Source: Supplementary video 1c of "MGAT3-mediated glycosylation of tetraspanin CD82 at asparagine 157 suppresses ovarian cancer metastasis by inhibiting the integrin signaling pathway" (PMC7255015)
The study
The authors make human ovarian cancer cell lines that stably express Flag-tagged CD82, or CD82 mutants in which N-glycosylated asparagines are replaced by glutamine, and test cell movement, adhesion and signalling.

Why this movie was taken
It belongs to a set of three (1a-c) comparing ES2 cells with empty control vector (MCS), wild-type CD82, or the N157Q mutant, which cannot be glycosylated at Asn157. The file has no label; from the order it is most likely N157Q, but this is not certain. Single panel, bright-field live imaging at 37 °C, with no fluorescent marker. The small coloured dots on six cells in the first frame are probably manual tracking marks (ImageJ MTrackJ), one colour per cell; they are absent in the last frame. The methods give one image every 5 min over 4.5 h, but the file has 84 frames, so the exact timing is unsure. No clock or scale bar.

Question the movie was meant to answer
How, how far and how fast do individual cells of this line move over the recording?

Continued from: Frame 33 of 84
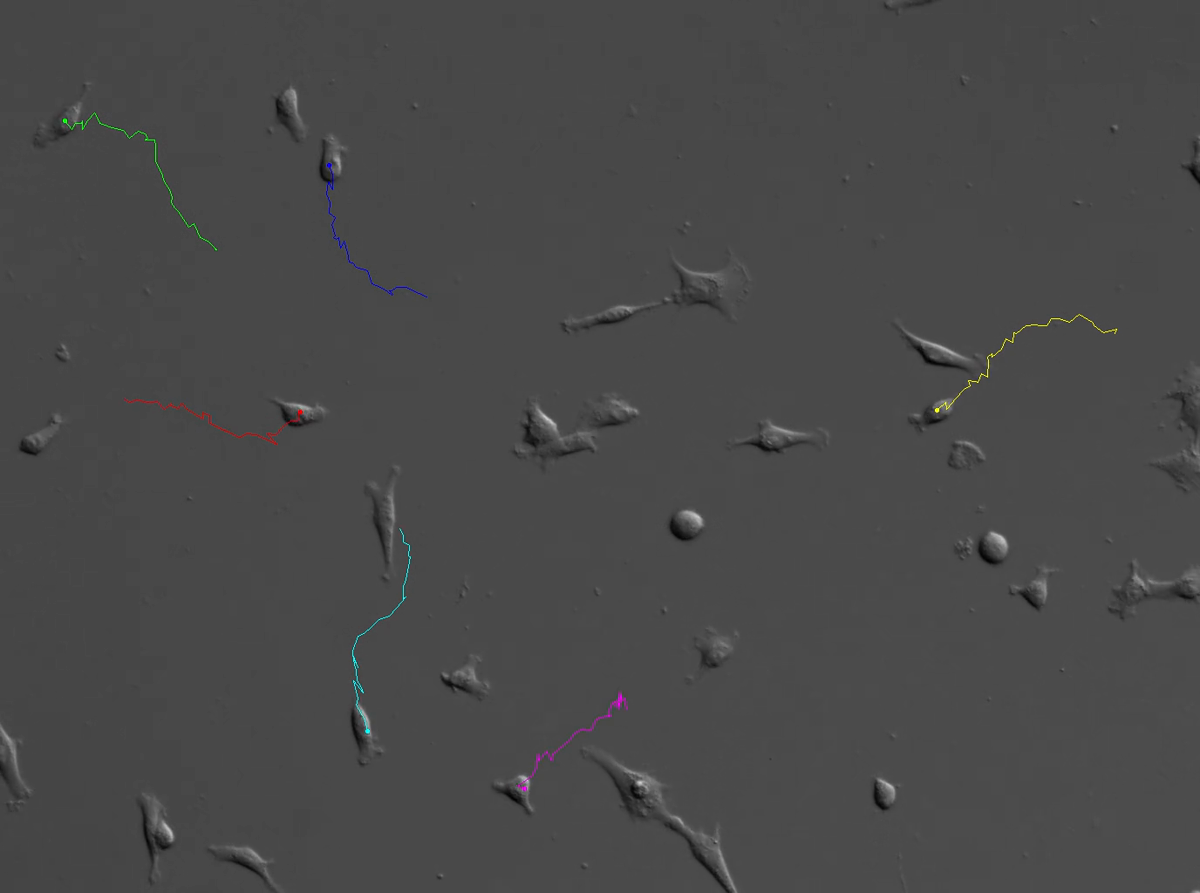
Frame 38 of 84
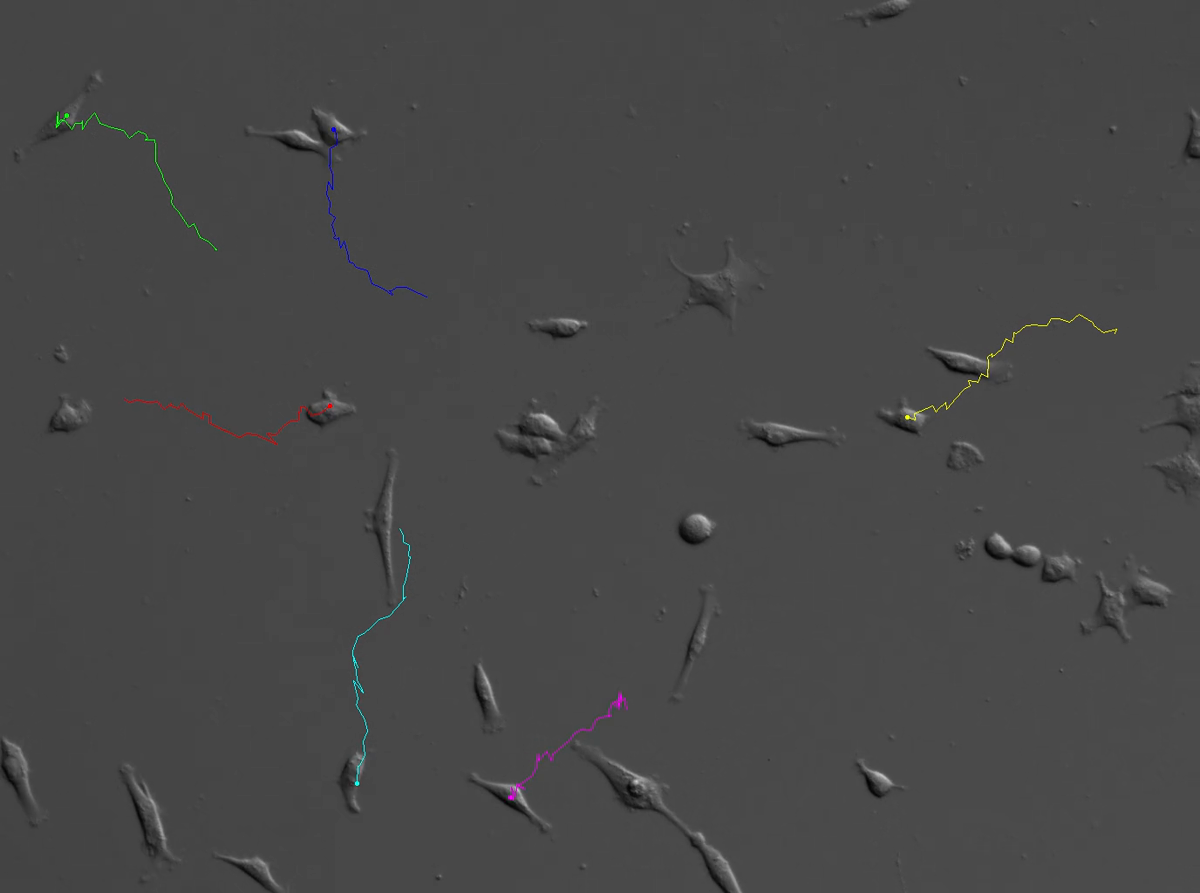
The rounded cell on the right was in mitosis: it stays a smooth sphere until frame 36, furrows in frame 37 and forms two round daughters by frame 38. Cleavage thus takes one or two frames after at least five spent round, presumably when the actomyosin ring closes after anaphase. The sphere right of centre has not cleaved, so its mitosis remains unproven.

Around it, two multipolar cells below centre each resolve to one axis and become spindles, but stretching has not yet carried them far. Another spindle loses its link to the broad, spread cell above centre by frame 34; its tail draws in and its body shifts away, fitting contraction after release.

The left, right and lower-left tracked cells advance. The upper-left one stretches between opposed ends and stalls, while its neighbour climbs until it touches an untracked cell. The sixth elongates across its former path with little gain, so elongation alone does not predict travel.

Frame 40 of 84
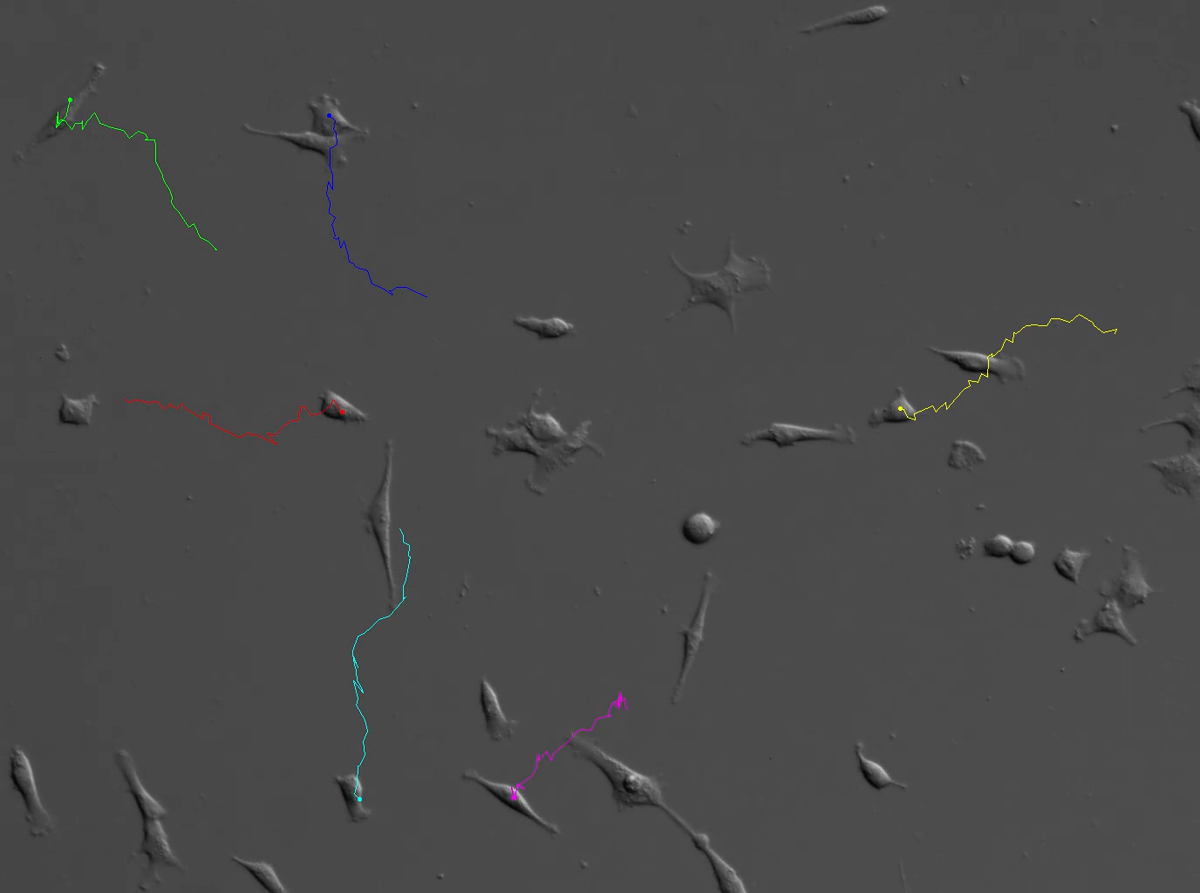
The new daughters on the right draw closer together while still round, their centres shifting nearer and a flattened contact forming, perhaps as spindle-driven separation ends and the cortex relaxes. They remain joined, and whether the final bridge has been cut cannot be resolved. The adjacent cell, touching one daughter in frame 38, pulls clear by the next frame. The sphere right of centre stays smooth and uncleaved after about eight frames, longer than the cell that just divided.

Among the tracked cells, the right one puts out an upward process and bends its course that way. The lower-left one continues down as a compact cell. The upper-left one shifts its body toward its upper end, a first sign that its tug-of-war is resolving. Its neighbour protrudes upward past the cell it touches, so contact has not stopped it. The sixth only stretches.

The central group spreads lobes on several sides and its bodies overlap again, so their near-separation did not last.

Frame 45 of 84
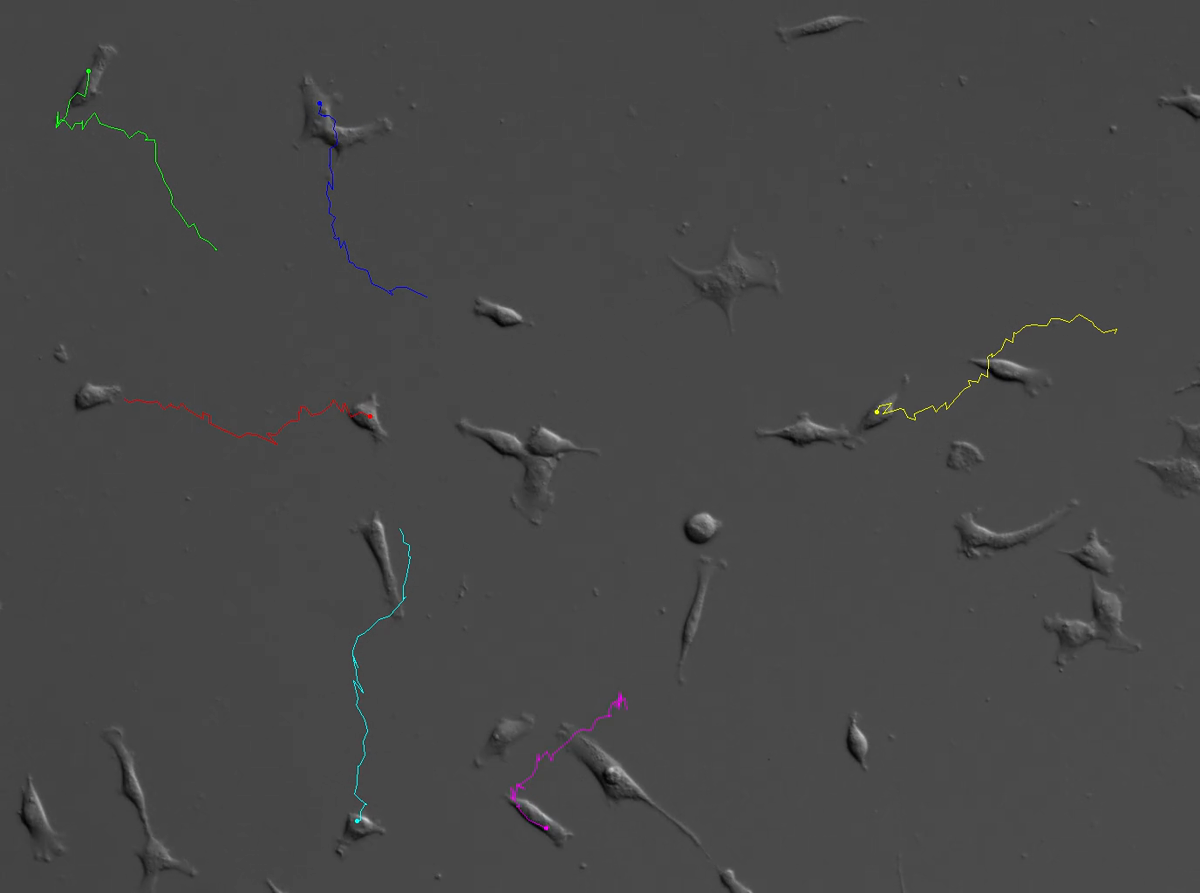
The new daughters on the right leave mitosis fast: they flatten within one frame, put out lobes by the next, and by frame 43 form one crescent with a broad end and a long, tapering arm. Integrin adhesions presumably re-form while actin drives spreading. The boundary between them is lost, so a persisting bridge or overlap are both possible. The sphere right of centre stays round and uncleaved after about 13 frames, suggesting delayed or arrested mitosis, or non-mitotic rounding.

The sixth tracked cell's stretching finally pays off: its upper-left end draws in by frame 45 and the shortened body steps toward the lower right, a sharp turn from its old course. The upper-left cell's tug-of-war ends likewise, its lower tail retracting as it moves toward its upper end. An untracked spindle above the lower-left cell's path abruptly pulls in its upper end.

The right tracked cell wavers and reaches a neighbour. Beside another tracked cell, the untracked cell it touches appears to swap its left process for a right one.

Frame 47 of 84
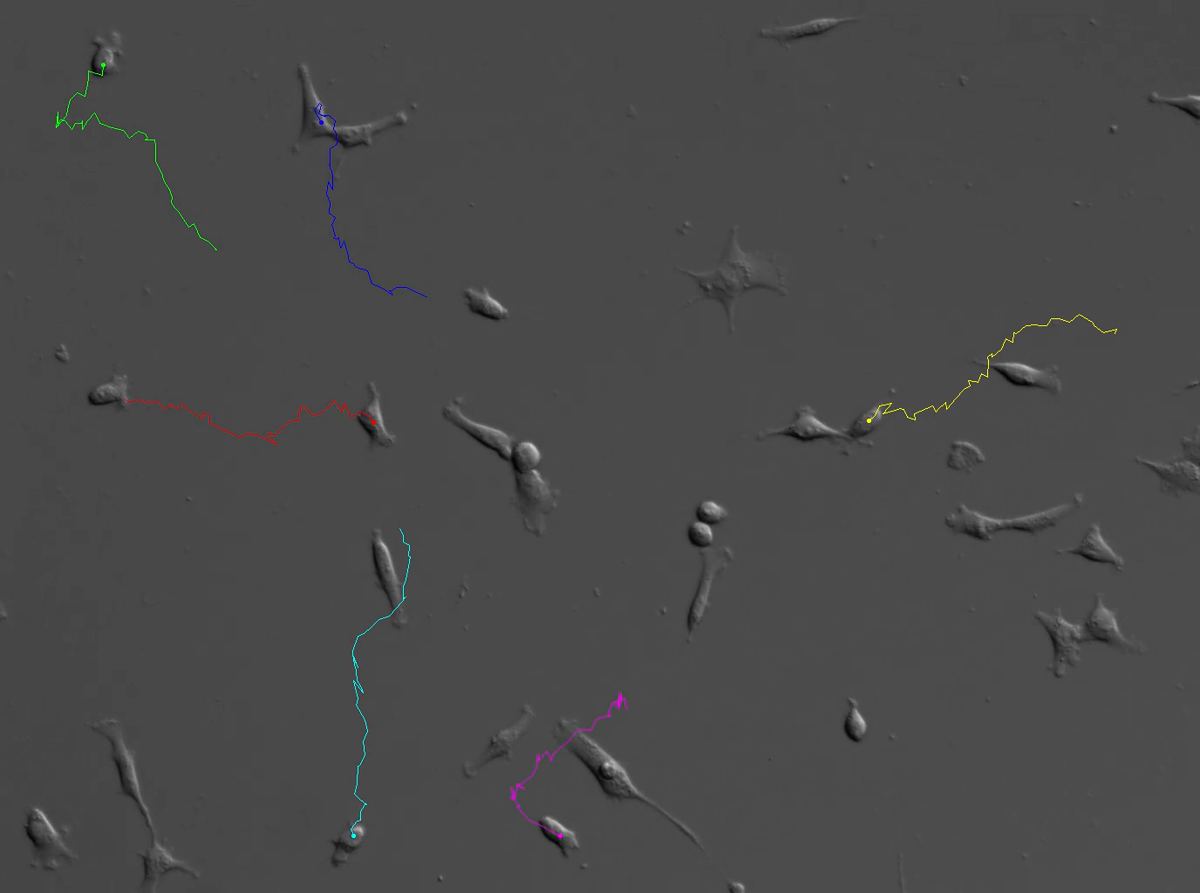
The sphere right of centre was in mitosis after all: it is still single in frame 46 and is two equal round daughters by frame 47. This rules out the arrest or non-mitotic rounding raised earlier. It stayed round for about 15 frames, more than twice as long as the recent divider on the right, yet its cleavage was just as quick. The extra time was therefore spent before furrowing, perhaps because chromosome alignment delayed release from the spindle checkpoint.

In the central group, one cell withdraws its long right arm and becomes a smooth ball within one frame, still pressed between its neighbours. This is probably mitotic entry, not yet proven.

Tail release continues elsewhere. The sixth tracked cell shortens and keeps its new lower-right course, while the upper-left cell draws in its lower end and compacts as it moves up. The upper-left cell's neighbour narrows beside the cell it touches, with little net gain. The spindle below the new daughters abruptly pulls in its lower end. Below centre, the once-bright cell trails a long process whose link to the body leaving the field is now only a faint trace, so these were two cells and their join has probably parted.

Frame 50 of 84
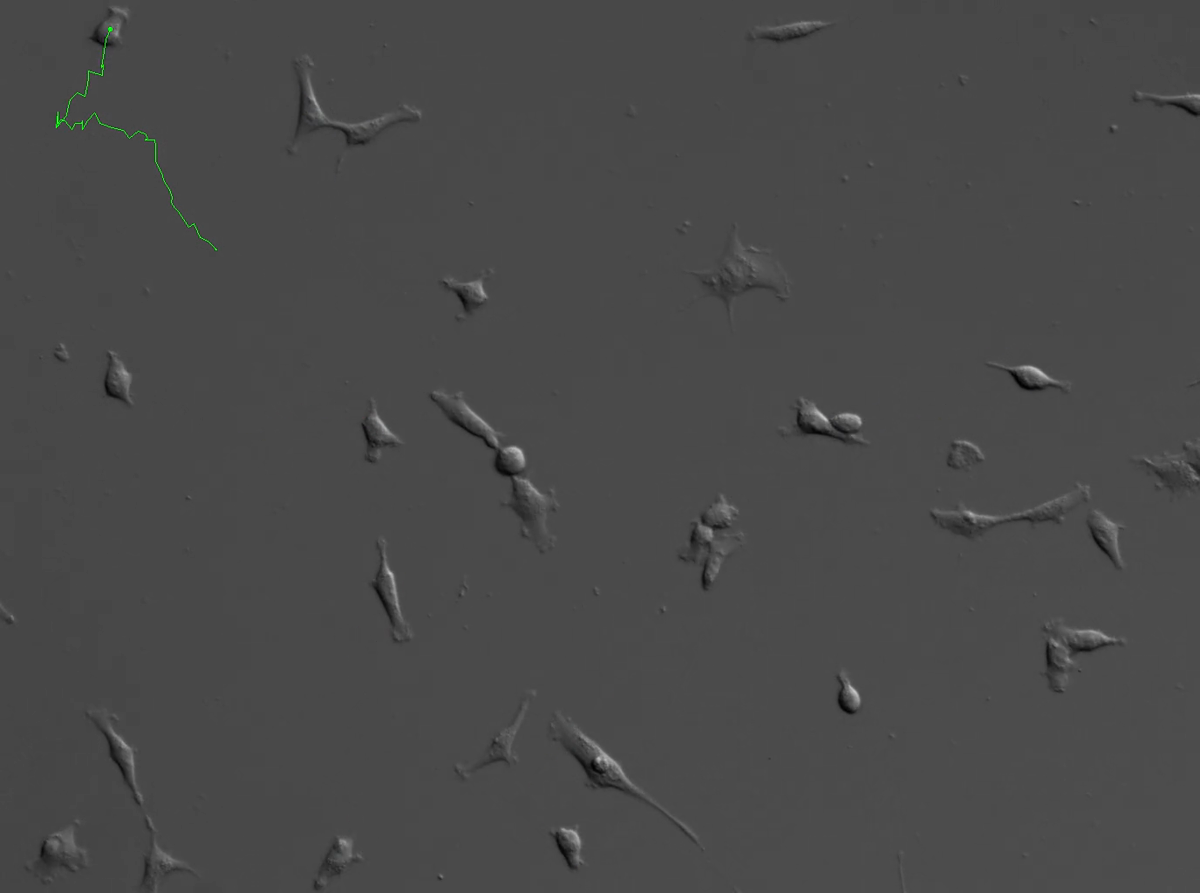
The new daughters right of centre leave mitosis: they remain round through frame 49, then by frame 50 put out ruffled lobes, presumably as actin protrusion resumes and integrin adhesions re-form. This is about three frames after cleavage, much like the earlier divider on the right, so their longer rounding did not noticeably delay re-spreading. The spindle cell below draws in its lower end and moves up against them. The central ball remains smooth and uncleaved, still compatible with mitosis.

The upper-left tracked cell continues upward, and the lower-left one keeps descending. The sixth slows and swings its long axis toward vertical. The right tracked cell slides onto its neighbour's process and becomes a compact oval by frame 50, perhaps from weaker spreading on top of another cell or early mitotic rounding. The upper-left cell's neighbour remains in contact with little net gain. Tracking ends for five cells after frame 49, but the cells themselves remain.

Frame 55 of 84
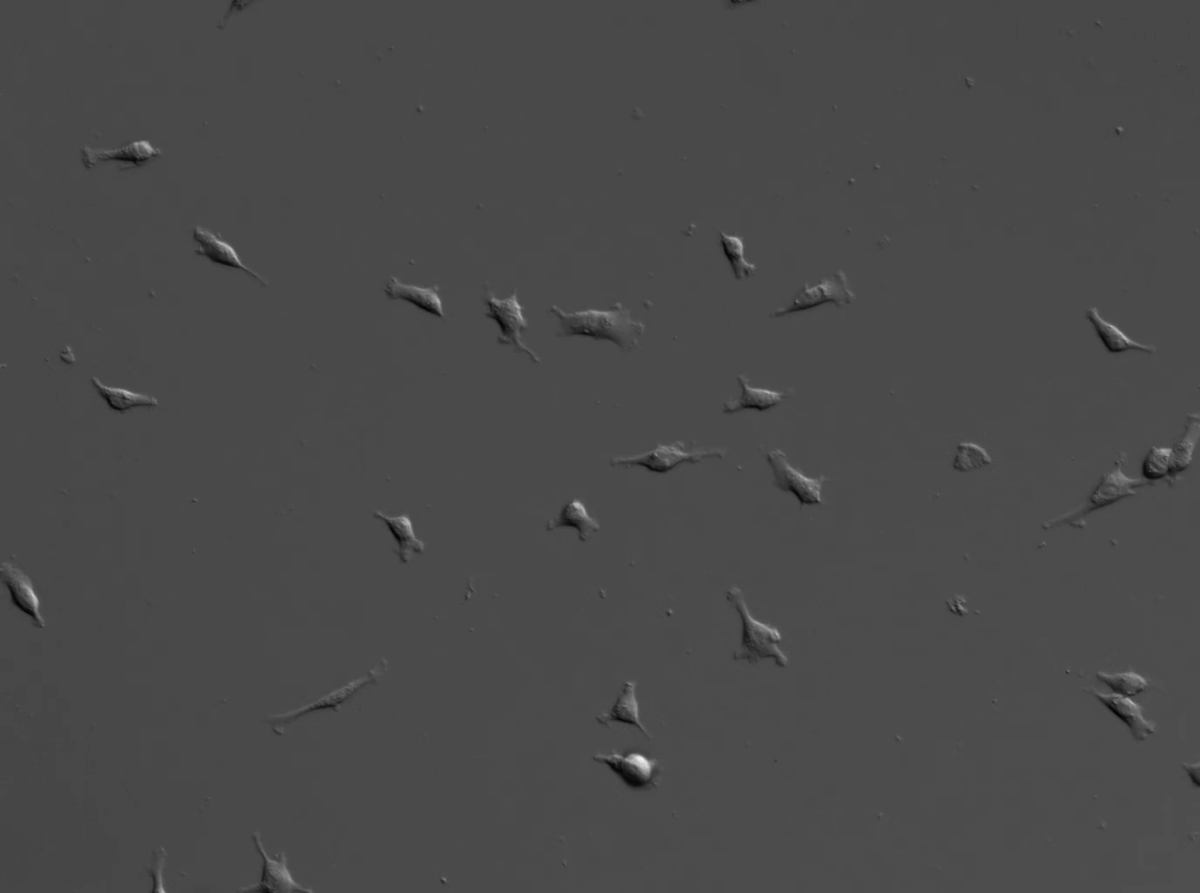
Four joined groups come apart through frame 54, by division or by broken links. The central ball was in mitosis: it turns angular in frame 52 and is two bodies by frame 53, one already lobed, so it can spread while squeezed between neighbours. The right-hand crescent thins to a thread and splits into two cells in frame 54, about 16 frames after cleavage. This supports its being the two daughters still joined, perhaps by a late bridge, with their opposite crawling finally breaking it. In the same frame, the V-shaped pair near the top loses its thin join and both arms shorten, fitting release of tension. At lower left, two cells crawling apart lose their strand by frame 52. The young daughters right of centre keep spreading into broad lobes, and the right tracked cell stays overlapped with the neighbour it mounted.

Frame 55 does not continue this. It is the opening scene again, cell for cell, without the tracking marks, so the file has returned to the start of the recording. The cells' apparent jump between frames 54 and 55 is an editing effect, not migration, and the unique recording is 54 images, close to the 4.5 h expected at 5-min intervals.

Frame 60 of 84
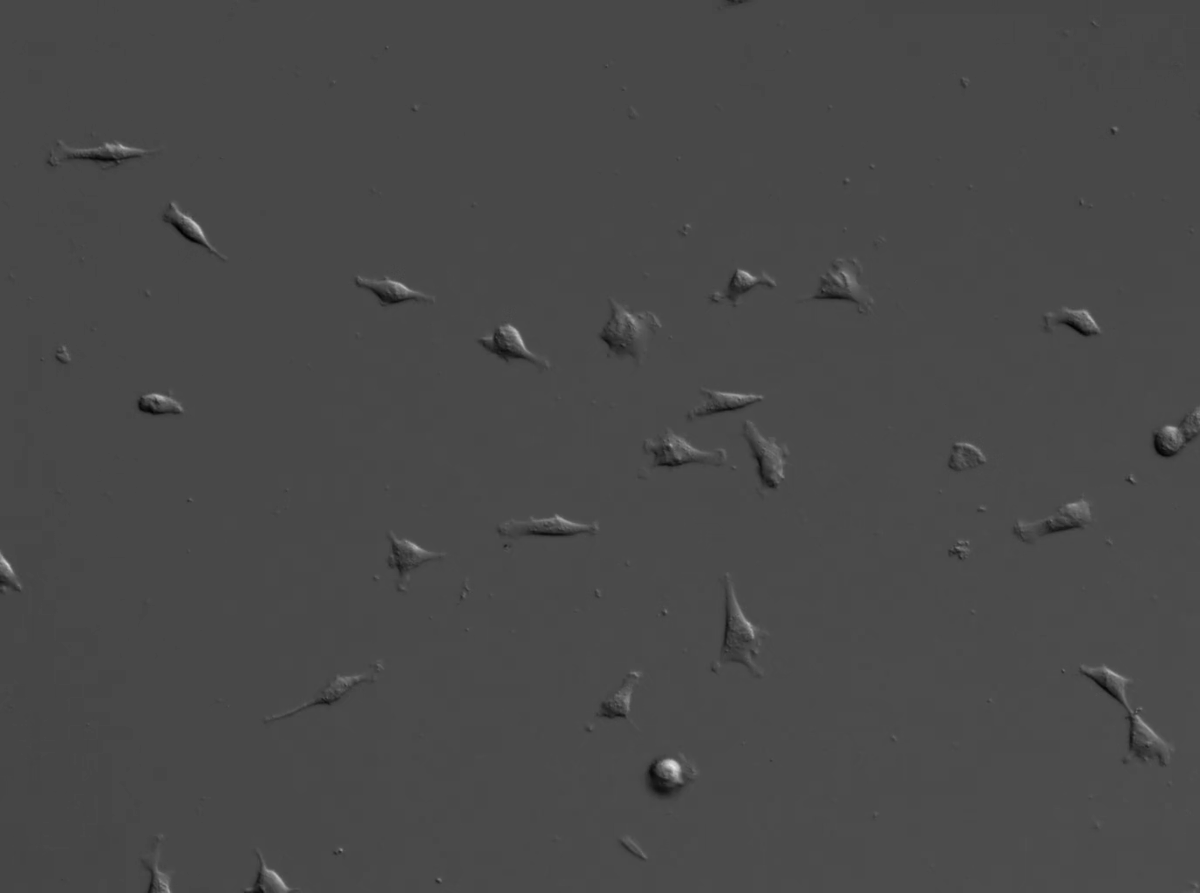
The cells repeat the opening moves already seen in frames 2-6, so these frames add no new migration; without the marks they show the extend-and-release cycle more clearly. In the upper left, an untracked cell pushes its left end ahead while its tail holds, so it mainly lengthens; the tracked cell below it pulls in its tail by frame 57, moves up and left, then stretches again. Farther down on the left, the left tracked cell loses its tail by frame 56 and travels right as a compact oval. Near the centre, a small arched cell re-spreads and becomes a spindle within two frames, then mostly elongates, while the broad cell above it becomes many-lobed and gains little ground.

Cell links respond to pulling. At the right, a stretched cell's end is clear of its clustered neighbours by frame 58 and the cell shortens away by the next frame, probably under myosin II tension. The lower-right pair slides end to end, still joined by a narrow neck.

Two rounded cells look alike but have different fates. The bright lower cell retracts its pointed process and is nearly spherical by frame 60, yet the first pass showed it flatten without forming two equal daughters. The right-edge cell is already round when the scene opens, and is the one seen to divide, so rounding alone does not identify mitosis.

